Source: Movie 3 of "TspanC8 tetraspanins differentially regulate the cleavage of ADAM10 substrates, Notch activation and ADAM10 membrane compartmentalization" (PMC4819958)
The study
The authors examine tetraspanins of the TspanC8 group, partners of the membrane metalloprotease ADAM10, in human cell lines. They study substrate cleavage, Notch signalling and the membrane environment of ADAM10.

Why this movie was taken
It belongs to a single-molecule tracking set comparing parental U2OS-N1 cells (human osteosarcoma cells expressing human Notch1) with cells stably expressing GFP-tagged Tspan5 or Tspan15. This one should be the Tspan15 cells. Living cells were incubated at 37 °C with Atto647N-labelled Fab fragments of an anti-ADAM10 antibody, at a concentration low enough to detect single molecules. Bright spots report labelled ADAM10 at the membrane near the coverslip; the GFP signal is not shown. Single grey-scale panel, TIRF microscopy, 100x/1.45 NA objective, one frame every 100 ms, 350 frames (about 35 s), played in real time. No scale bar or clock is printed.

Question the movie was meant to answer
How do individual ADAM10 molecules behave in the plasma membrane of cells expressing Tspan15?

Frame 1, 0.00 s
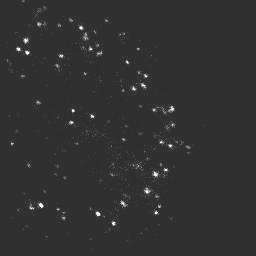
ADAM10 is a membrane-spanning metalloprotease that cuts the extracellular part of proteins such as Notch and N-cadherin, so it must meet its substrates within the plane of the plasma membrane. From other work, TspanC8 tetraspanins bind ADAM10, help it leave the endoplasmic reticulum and reach the surface, and influence which substrates it cuts. Tspan15 favours N-cadherin cleavage and does not support Notch signalling as Tspan5 does. One possible reason is that each partner places the protease in a different membrane environment, which should show in how freely it diffuses, pauses or becomes confined.

At this moment, Fab-labelled ADAM10 lies scattered over the lower membrane of what is presumably one spread Tspan15 cell, with dozens of separate spots and an almost empty area probably beyond the cell's margin. Because only a small fraction is labelled, this sparseness does not measure ADAM10 abundance, and Tspan15 itself is unseen. Compact bright spots sit beside dim or smeared ones. Bright spots may hold several labelled molecules close together, perhaps in a tetraspanin assembly or endocytic structure; faint ones may be single Fabs, molecules moving during the exposure, or membrane farther from the coverslip. One frame cannot tell mobile from confined ADAM10.

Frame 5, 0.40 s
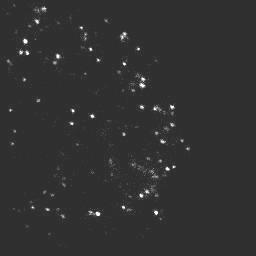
ADAM10 is already showing different kinds of motion in the same membrane. Some molecules or small groups stay put for all five frames, including a trio near the cell's centre and two bright spots near its lower edge, so they are probably tethered or confined, perhaps by tetraspanin partners, the cortex or an endocytic structure. Others shift between frames: one near the lower left edge moves away quickly, then slows, as Brownian motion or a transient trap could produce.

Toward the lower right, one compact spot stretches into a streak and fades into diffuse signal, while its neighbour broadens and then gives way to two compact spots. Labelled ADAM10 may be separating from a shared site, or independent molecules may be crossing within the optical limit; smear is expected when a molecule moves during an exposure.

One bright spot vanishes within 0.1 s, which fits bleaching of a single or few dyes better than gradual internalisation, although Fab release is possible.

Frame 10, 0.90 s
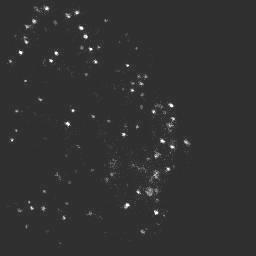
ADAM10 behaves as a mixed, changing population: some molecules stay in place while others move, stop or drop out. In the central trio, one spot keeps its position, one falls to less than half its brightness in place between 0.5 and 0.7 s, and one shifts sideways between 0.6 and 0.7 s and then stays near its new site. My earlier reading of the whole trio as probably confined was therefore too strong; for that molecule, a brief pause within diffusion fits better, perhaps at a cortical barrier or partner-rich patch, although chance could also produce it.

The in-place dimming suggests that one of several dyes bleached or went dark, or that the membrane moved slightly away from the coverslip. Near the lower edge, one of the two spots that looked held is lost in a single step by 0.7 s, as bleaching would do. Close by, a pair that was unresolved at 0.3 s parts by 0.5 s and draws together again by 0.9 s. They could share a tetraspanin assembly or simply cross paths repeatedly.

Near the upper right margin, several labels crowd together at 0.5 to 0.6 s and have loosened again by 0.9 s. A pair newly appears near the upper margin by 0.9 s, through fresh Fab binding, diffusion or delivery. The hazy patches toward the lower right persist, perhaps rapidly moving ADAM10 or labelled compartments slightly deeper.

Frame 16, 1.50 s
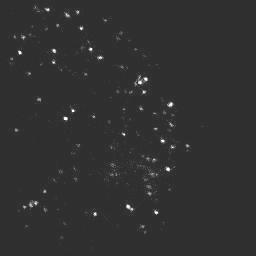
Labelled ADAM10 gathers locally for a second time while many of its neighbours stay fixed. Near the cell's upper right margin, where labels had already crowded at 0.5 to 0.6 s, about five separate spots close up from 1.0 s, form a bright, almost unresolved cluster at 1.2 to 1.3 s, then partly separate into two bright spots with fainter signal by 1.5 s. Reversible encounters in a tetraspanin-rich or cortically confined patch could produce this, but so could chance crossings. With Tspan15 unseen, its role there is a guess.

The close pair near the lower edge separates slightly and merges again several times, and is just resolvable at 1.5 s. Staying near each other since the start of the movie makes a simple crossing less likely, though it does not show binding.

Left of centre, the trio member that had shifted at 0.6 to 0.7 s moves again, this time toward a stationary neighbour, mostly between 1.0 and 1.4 s, and then slows beside it. Because that neighbour and several spots along the right side hold their positions, this is local motion rather than cell or stage drift.

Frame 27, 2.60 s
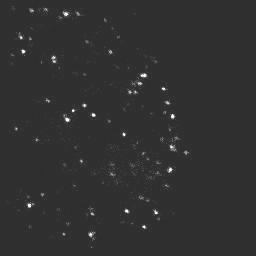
The recurring gathering near the upper right margin now looks more like local confinement of labelled ADAM10 than a chance crossing. Its members spread into separate spots at 1.7 to 1.9 s, draw close again by 2.0 to 2.2 s, merge into a bright group at 2.4 s, and partly resolve by 2.6 s. A tetraspanin-rich area or a cortical corral could hold them loosely in this way, though Tspan15's part remains a guess.

ADAM10 also converges near the lower left edge, where three spots become one bright patch by 1.9 s. By 2.2 s it has lost about half its signal, but it stays compact, so encounters may last while dyes bleach or members leave.

The lower-edge pair is a single spot from 1.6 s onward; the combined signal falls by about a third in one frame, so one label bleached or left rather than merging with the other. In contrast, one central molecule or group barely moves throughout, consistent with tethering. Left of centre, the trio member that dimmed before 0.7 s returns to its former brightness at the same place between 2.1 and 2.3 s. A dye recovering from a dark state explains this most simply, although another labelled molecule could have joined it.

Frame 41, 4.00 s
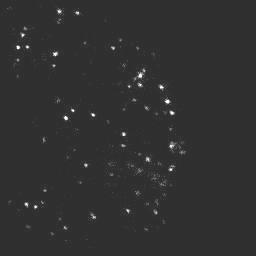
Labelled ADAM10 is mostly separating in this interval, which suggests its close associations are temporary. The compact patch near the lower left edge, together since about 1.9 s, resolves into two bright spots by 4.0 s. Near the upper left, a close pair parts between 2.8 and 3.1 s, then stays apart.

In the group near the upper right margin, the upper members remain clustered, but a pair at its lower end splits from 3.1 s, one member moving steadily away. If this is a corral or tetraspanin-rich area, it is leaky: my confinement reading holds only for part of the group.

Other ADAM10 stays in place: the central spot and three to its left move little. The extra spot sharp among these three at 2.6 s shifts and fades at 2.7 s and is gone by 2.8 s, so it was a molecule passing through or pausing briefly, not one of the held sites. Toward the lower right, a dim stationary spot brightens at 3.3 s and remains visible, perhaps because another labelled molecule was captured there, though membrane moving closer to the coverslip could do the same.

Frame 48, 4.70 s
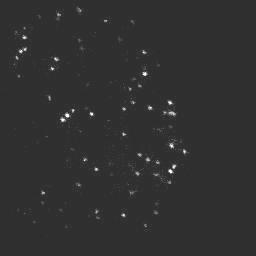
Labelled ADAM10 continues to separate, and one held site gains a second label. Left of centre, the lower member of the stable pair broadens at 4.2 s and becomes two bright spots by 4.3 to 4.4 s; these stay side by side through 4.7 s. Their combined signal rises by more than half within 0.1 s, so a newly arrived or newly lit molecule beside the original explains this better than one group splitting, although the brightest spots are clipped and cannot be counted exactly. Below them, a spot smears at 4.1 s and is replaced by two by 4.2 s, which then drift further apart, fitting freer diffusion.

The group near the upper right margin thins to one bright spot and several dim ones. One member drops sharply between 4.4 and 4.5 s, probably by bleaching, so the loss need not mean the patch dissolved. The two spots from the lower-left patch also disappear, one dimming at 4.1 s and the other lost at 4.6 s, hiding their later paths.

The main central spot stays anchored while its lower companion fades, so tethering outlasts many neighbouring encounters.

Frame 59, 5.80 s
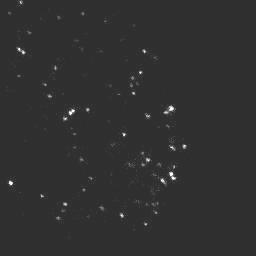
Labelled ADAM10 can switch from fast motion to arrest: toward the lower right, a diffuse patch at 5.1 to 5.2 s gives way to one compact bright spot by 5.4 s, which stays close by through 5.8 s. This favours rapidly moving ADAM10 over deeper compartments for at least this haze. Capture by a partner assembly or cortical trap would fit, though an unrelated molecule could have landed there.

On the upper right edge, another labelled molecule stays smeared over one small area until about 5.4 s, appears compact by 5.5 to 5.6 s and then closes on the bright spot just above it, probably fast movement inside a corral followed by slowing. Farther down the same edge, two more labels alternate between smeared and compact from frame to frame, so such slowing is brief.

Left of centre, the middle of three neighbours merges with the lower one by 5.4 s, then lies against the upper one by 5.8 s, as if shuttling between held sites, although identities can swap when spots overlap.

The group near the upper right margin still holds about five spots, so that patch did not dissolve. The central spot remains anchored.

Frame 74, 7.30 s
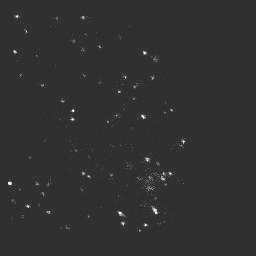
Labelled ADAM10 that has slowed speeds up and slows again, so arrest looks temporary. On the lower part of the right edge, one of the two alternating labels is compact from 5.8 to 6.2 s, smears at 6.3 s, flickers between sharp and diffuse until about 7.1 s, and is compact by 7.3 s at a slightly displaced site. Repeated slowing in a leaky corral would fit, though another molecule could have replaced it.

The group near the upper right margin loosens from 6.3 s and is widely scattered by 7.3 s. If this was a tetraspanin-rich patch, it held ADAM10 for seconds rather than permanently.

Left of centre, the middle molecule moves from its upper neighbour toward the lower one by 6.3 s, then back beneath the upper one by 6.6 s. This supports shuttling, although the lower spot is gone by 7.3 s.

The long-anchored central spot disappears in one or two frames between 6.1 and 6.3 s without drifting, so bleaching or Fab loss is likelier than untethering. Toward the lower right, haze spreads beside a steady compact spot, probably fast and held ADAM10 within nearby membrane.

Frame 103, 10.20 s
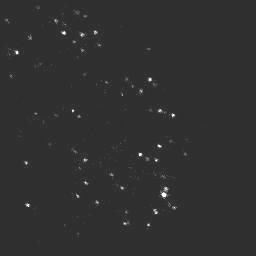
ADAM10 appears to be condensing from fast motion into a more compact association. Toward the lower right, the haze shrinks from 7.8 s toward neighbouring held spots. By 9.3 s a short chain of spots runs downward from its last remnant while another label lies below it, and by 9.5 to 9.7 s a very bright compact group sits between them; two spots resolve there at 10.2 s. Capture by a shared assembly, cortical trap or endocytic structure would fit, though separately arriving molecules could look the same.

Left of centre, the upper spot stays fixed while its companion moves from below it to its right side by 8.8 s, then remains close, probably sharing a local compartment rather than being rigidly bound.

On the lower part of the right edge, the smeared signal resolves into two spots as early as 7.5 s, and these draw apart by 9.7 s, so my reading of one molecule in a corral was too simple.

Near the upper left margin, labelled ADAM10 becomes denser by 9.7 s, through diffusion, new Fab binding or closer membrane contact.

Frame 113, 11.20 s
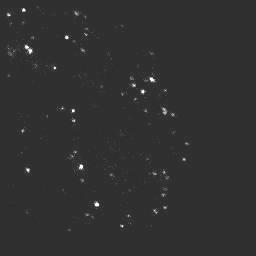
ADAM10 in the compact lower-right group remains locally held, but its dimming is probably not its own. The group is brightest at 10.4 s, resolves into two bright neighbours at 10.9 s, and is reduced to two dim spots at nearly the same sites by 11.0 s. Other labels across the lower right part of the cell weaken over the same 0.3 s, to less than half their combined signal, while the upper right brightens by 11.2 s. Independent bleaching would not coordinate distant sites in this way, so a shift in illumination, focus or membrane contact is the likelier cause, and this should not be read as ADAM10 leaving the group.

Encounters continue elsewhere. Near the upper left margin, one molecule or group approaches another from 10.7 s and they nearly touch by 11.2 s. Left of centre, the mobile companion passes beneath its fixed neighbour without escaping, supporting a shared local compartment. Farther down, a spot brightens almost in place between 10.3 and 10.7 s and stays bright, by more than the general brightening of that region, perhaps because another labelled ADAM10 joined a held assembly.

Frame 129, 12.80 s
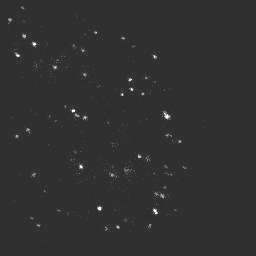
ADAM10 alternates here between brief arrests and looser encounters. Near the cell's centre, a labelled molecule appears by 11.5 s, keeps its place through 12.3 s, then is gone by 12.5 s. It sits beside haze, so capture from fast motion followed by release or bleaching would fit. Another compact spot, to its right by 12.3 s, is still in place at 12.8 s.

On the right edge, three neighbours close into one bright, elongated group by 12.0 s and stay together, which is more than a passing crossing. The upper-left pair instead parts after 11.5 s, so that contact was brief.

Left of centre, the fixed molecule keeps its companion while a third spot appears alongside at 12.5 s, perhaps recruited to the same compartment. Farther down, the long-held spot fades at 12.3 to 12.5 s with slightly displaced signal, then is bright again at its original site. Dye blinking, or escape and refilling of a stable trap, could explain this.

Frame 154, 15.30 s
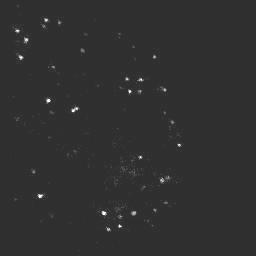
Fast-moving ADAM10 again appears to be captured beside a held molecule. Toward the lower right, the haze next to a steady spot gives way within 0.1 s to a very bright compact signal at 12.9 s, which persists through 14.5 s, falls in two or three steps from 14.8 s and is gone by 15.0 s while its neighbour remains. That fits a trap holding several labels for about two seconds, then losing them to bleaching or escape. Just below, another pair becomes a broad bright patch at 13.2 to 13.6 s, then separates from 13.8 s.

The right-edge trio breaks into a string of separate spots by 13.2 s, so that association was loose after all. Left of centre, one of the two mobile spots is lost by 13.0 s; the other closes on the fixed neighbour, merges by 14.9 s and emerges on its other side, supporting a shared compartment. Farther down, the spot that had flickered back is gone by 13.2 s and not seen again in this interval, favouring blinking then bleaching over a repeatedly refilled trap.

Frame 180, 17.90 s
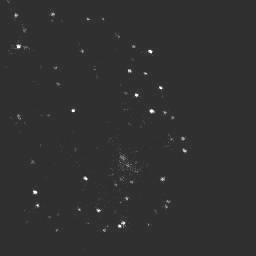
ADAM10 can escape an apparently shared compartment. Left of centre, the companion moves off its fixed neighbour between 15.3 and 16.2 s, stays nearby at a new site until 17.0 s, then is gone by 17.4 s. My shared-compartment reading therefore needs limiting: any boundary was leaky, while the neighbour stays tethered throughout. The companion's slowing nearby suggests a second, short-lived hold, perhaps in the cortex or a partner assembly.

Associations elsewhere last about a second. On the lower right, two spots that are still separate at 15.8 to 16.0 s merge at 16.1 s, stay compact through 17.2 s, resolve at 17.3 to 17.6 s and leave one by 17.8 s. Near the lower edge, dim spots give way to a bright one by 16.2 s, which shifts by 17.5 s and is much dimmer by 17.9 s.

The haze keeps roughly the same territory after its steady compact neighbour dims in place and disappears. That persistence revives deeper labelled compartments as a possible source, alongside fast membrane ADAM10.

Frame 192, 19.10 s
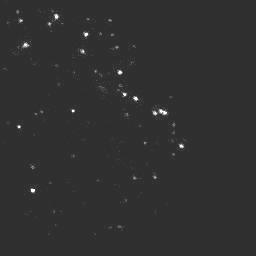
ADAM10 builds a new local association at the right-hand margin. A single bright, nearly stationary site has dimmer companions at 17.9 to 18.5 s; at 18.6 s the local signal more than doubles within 0.1 s as bright labels appear beside it, and three close spots are resolved at 19.1 s. Capture of fast-diffusing molecules at an already occupied site would fit a partner assembly or cortical trap, but so abrupt a start also allows fresh Fab binding or dyes leaving a dark state, because no approach is visible. Left of centre, the tethered molecule still holds its place.

Between 19.0 and 19.1 s, the haze almost disappears and a bright site near the lower edge dims sharply, while several sites near the upper left and the right-margin group brighten. The lower right loses about half its signal and the upper left doubles in the same 0.1 s. Independent bleaching or diffusion is unlikely to do this across the cell at once; a change in membrane contact, focus or evanescent illumination is more plausible, so these changes should not be counted as ADAM10 release or recruitment. The haze's abrupt loss also keeps deeper labelled compartments in play, without excluding fast membrane ADAM10.

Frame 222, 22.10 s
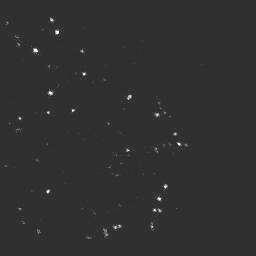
ADAM10 is being held for seconds at several sites while molecules pass through others. Left of centre, a bright molecule or small group appears abruptly at 19.2 s where nothing was visible 0.1 s earlier, through landing, fresh Fab binding or a dye lighting up. It stays within a small area through 22.1 s, with a dimmer one below it and the long-tethered molecule beside them. Loose local confinement, cortical or partner-based, could create this, though Tspan15 is unseen.

Near the upper left margin, a bright signal stays nearly put until 21.1 s, then travels a short distance in successive steps until about 21.7 s and slows again. Because it can be followed frame by frame, this is one molecule or group changing place rather than a newcomer. The right-hand trio is down to one bright label with a dim one beside it by 19.8 s, so occupancy outlasts the cluster.

The lower-edge site is bright again by 19.3 s, and much of the lower right signal with it, which supports an optical cause for the dip at 19.1 s; the haze itself returns only faintly. By 22.1 s, ADAM10 lines the lower right margin, perhaps following the cell edge or underlying cortex.

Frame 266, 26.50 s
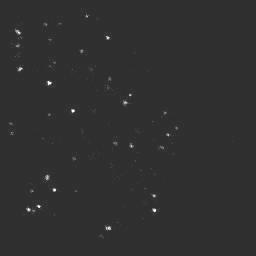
ADAM10 can stay local while still moving all the time. Left of centre, the bright molecule or small group near the tether changes place at almost every 0.1 s step, by about as much as a typical mobile label here. It turns back toward its neighbours between 23.4 and 23.7 s, yet ends farther from them by 26.5 s, staying compact, while the long-tethered molecule does not move. A fixed anchor is therefore wrong for it; diffusion within a loose or shifting confinement zone fits, and chance accounts for the net displacement without any cortical drag.

Toward the upper right, two neighbours nearly coincide around 22.1 s and are side by side again by 22.8 s. They merge at 25.5 s and reappear nearly one above the other by 25.8 s, still close at 26.5 s. This suggests a shared compartment rather than a rigid complex, although identities may swap at each merger.

Along the lower right margin, the line thins to mainly two labels by 26.5 s, which weakens my idea of a structure following the edge, but one site there stays occupied throughout. Near the lower left, labelled ADAM10 instead becomes denser from 24.2 s, through diffusion or fresh Fab binding.

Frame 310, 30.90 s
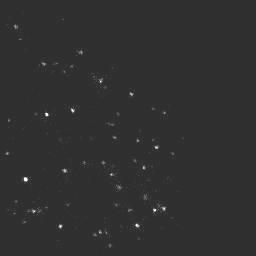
ADAM10 shows both lasting retention and mobile exchange. Left of centre, the long-tethered molecule or group keeps its place throughout, dimming around 28.7 s and recovering by about 29.0 s. At 30.1 s it goes almost dark for a single frame while its neighbour stays bright, so it probably carries only one or a few dyes. The bright wanderer near it is lost within about 0.1 s at 27.7 s from nearly full brightness, as bleaching or a dark state would do, rather than by moving off. A dim site beside the tether alternates between dim and bright and is brighter from 30.0 s, which could reflect blinking or labels entering and leaving a trap.

At the lower right margin, one site also stays occupied; its companion lies above it until about 30.1 s and one is beside it by 30.9 s, suggesting loose local confinement or replacement. In the upper-right pair, the lower member is lost by 28.8 s while the upper persists nearby, so bleaching could explain the loss as well as separation.

Near the lower left, a bright spot moves toward a row of labels, slowing between 27.2 and 29.4 s, perhaps captured along the cortex. Upper spots brighten as lower ones dim at 27.1 s and again at 27.8, 28.5, 29.9 and 30.3 s; these brief, reversible swings are probably optical, not turnover.

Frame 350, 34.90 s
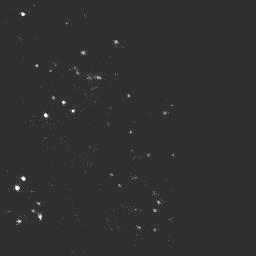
ADAM10 ends the recording still split between held and mobile molecules. The lower-right-margin site noted since 22.1 s keeps its exact place, and so does one bright site left of centre, which fits cortical or partner-based tethering. Beside the latter, a neighbour goes dark from 33.7 to 34.3 s, is bright at 34.5 s, dim at 34.6 to 34.7 s and bright again at 34.8 to 34.9 s in nearly the same place. Switching this fast favours a blinking dye over a trap that empties and refills.

Toward the lower left, a bright molecule or group wanders within a small area. A dimmer label below it, visible since 31.6 s, brightens at about 33.1 s and edges closer until it lies beside the first by 34.1 s. The two are separate spots at each step from 33.1 s, so this is approach, perhaps into a shared confinement zone, and not one patch splitting. To its right, another spot stays nearly put for over two seconds, then is lost by 33.3 s, probably bleached.

Many labels remain at the end, suggesting that fresh Fab binding partly offsets bleaching. Whether Tspan15 sets this mix of motion needs tracks compared with parental and Tspan5 cells.

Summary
ADAM10 must meet its substrates within the plasma membrane, so its mobility shapes its access to them. From other work, Tspan15 binds ADAM10, helps it reach the surface and favours N-cadherin cleavage. Here sparse Fab-labelled ADAM10 showed mixed behaviour throughout. One site left of centre stayed put from 0 to 34.9 s, while most labels that could be followed moved at almost every 0.1 s step. Loose gatherings formed and dispersed: near the upper right margin signals came together at 0.5 to 0.6, 1.2 to 1.3 and 2.4 s, then scattered by 7.3 s. At the right edge a trio lasted from 12.0 s until it separated by 13.2 s, and another appeared from 18.6 s. Toward the lower right, diffuse signal gave way to compact spots at 5.4 and 12.9 s, probably capture of fast molecules. Bright spots fell from about 60 to about 33 within 9 s, then stayed at roughly 20 to 40, as if bleaching and Fab loss came to be balanced by fresh binding. At times, for example at 11.0, 19.1 and 27.1 to 30.3 s, one part of the cell dimmed as another brightened. These swings are probably optical and should not be counted as release or recruitment.

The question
The movie answers this partly. Individual labelled ADAM10 molecules or small groups are heterogeneous: most diffuse, some pause or stay within small areas, and a few remain fixed. The fixed site is found in almost every frame; short-lived association shows at 0.5 to 7.3 s, shuttling between neighbouring sites at 5.4 to 6.6 s, and apparent capture at 5.1 to 5.4 s. Identities are often ambiguous where spots overlap, and the brightest spots are clipped, so dyes cannot be counted. Tspan15 is unseen and there is no scale. Tracked in the same way, the two companion movies, presumably parental and Tspan5 cells, gave mobilities too close to this one to separate with one cell each. A review reports that Tspan15, but not Tspan5, raised the diffusion coefficient of ADAM10 by 50% [PMC8268256]; this single movie neither confirms nor contradicts that.

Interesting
First, a dim site below the centre was occupied in most frames until 15 s, almost empty from 15 to 25 s, and occupied again at the same place in nearly all of the last 5 s. The lower-right-margin site, in contrast, was rarely empty. Such a return suggests a stable trap refilled by new molecules. Confidence is moderate, because a long dark state or Fab binding to a spot on the glass could look similar. Imaging GFP-Tspan15, clathrin and actin together, with a control Fab, would test this.

Second, the fixed site left of centre outlasts most neighbours for 35 s with hardly any jitter, yet goes almost dark for one frame at 30.1 s. That suggests one or a few durable dyes rather than a large assembly. Persistence is certain, the cause is not: an anchored molecule and Fab stuck to glass both fit. Stepwise bleaching and Fab washout would count labels; actin disruption would test tethering.

Third, the bright label beside it appears abruptly at 19.2 s, wanders, and is lost within about 0.1 s at 27.7 s. Its short steps match those of typical mobile labels, but its spread grows more slowly than free diffusion would give over the first second, suggesting loose confinement rather than transport along the cortex. Confidence is low, from one track. Tracking many such labels with and without actin disruption would help.

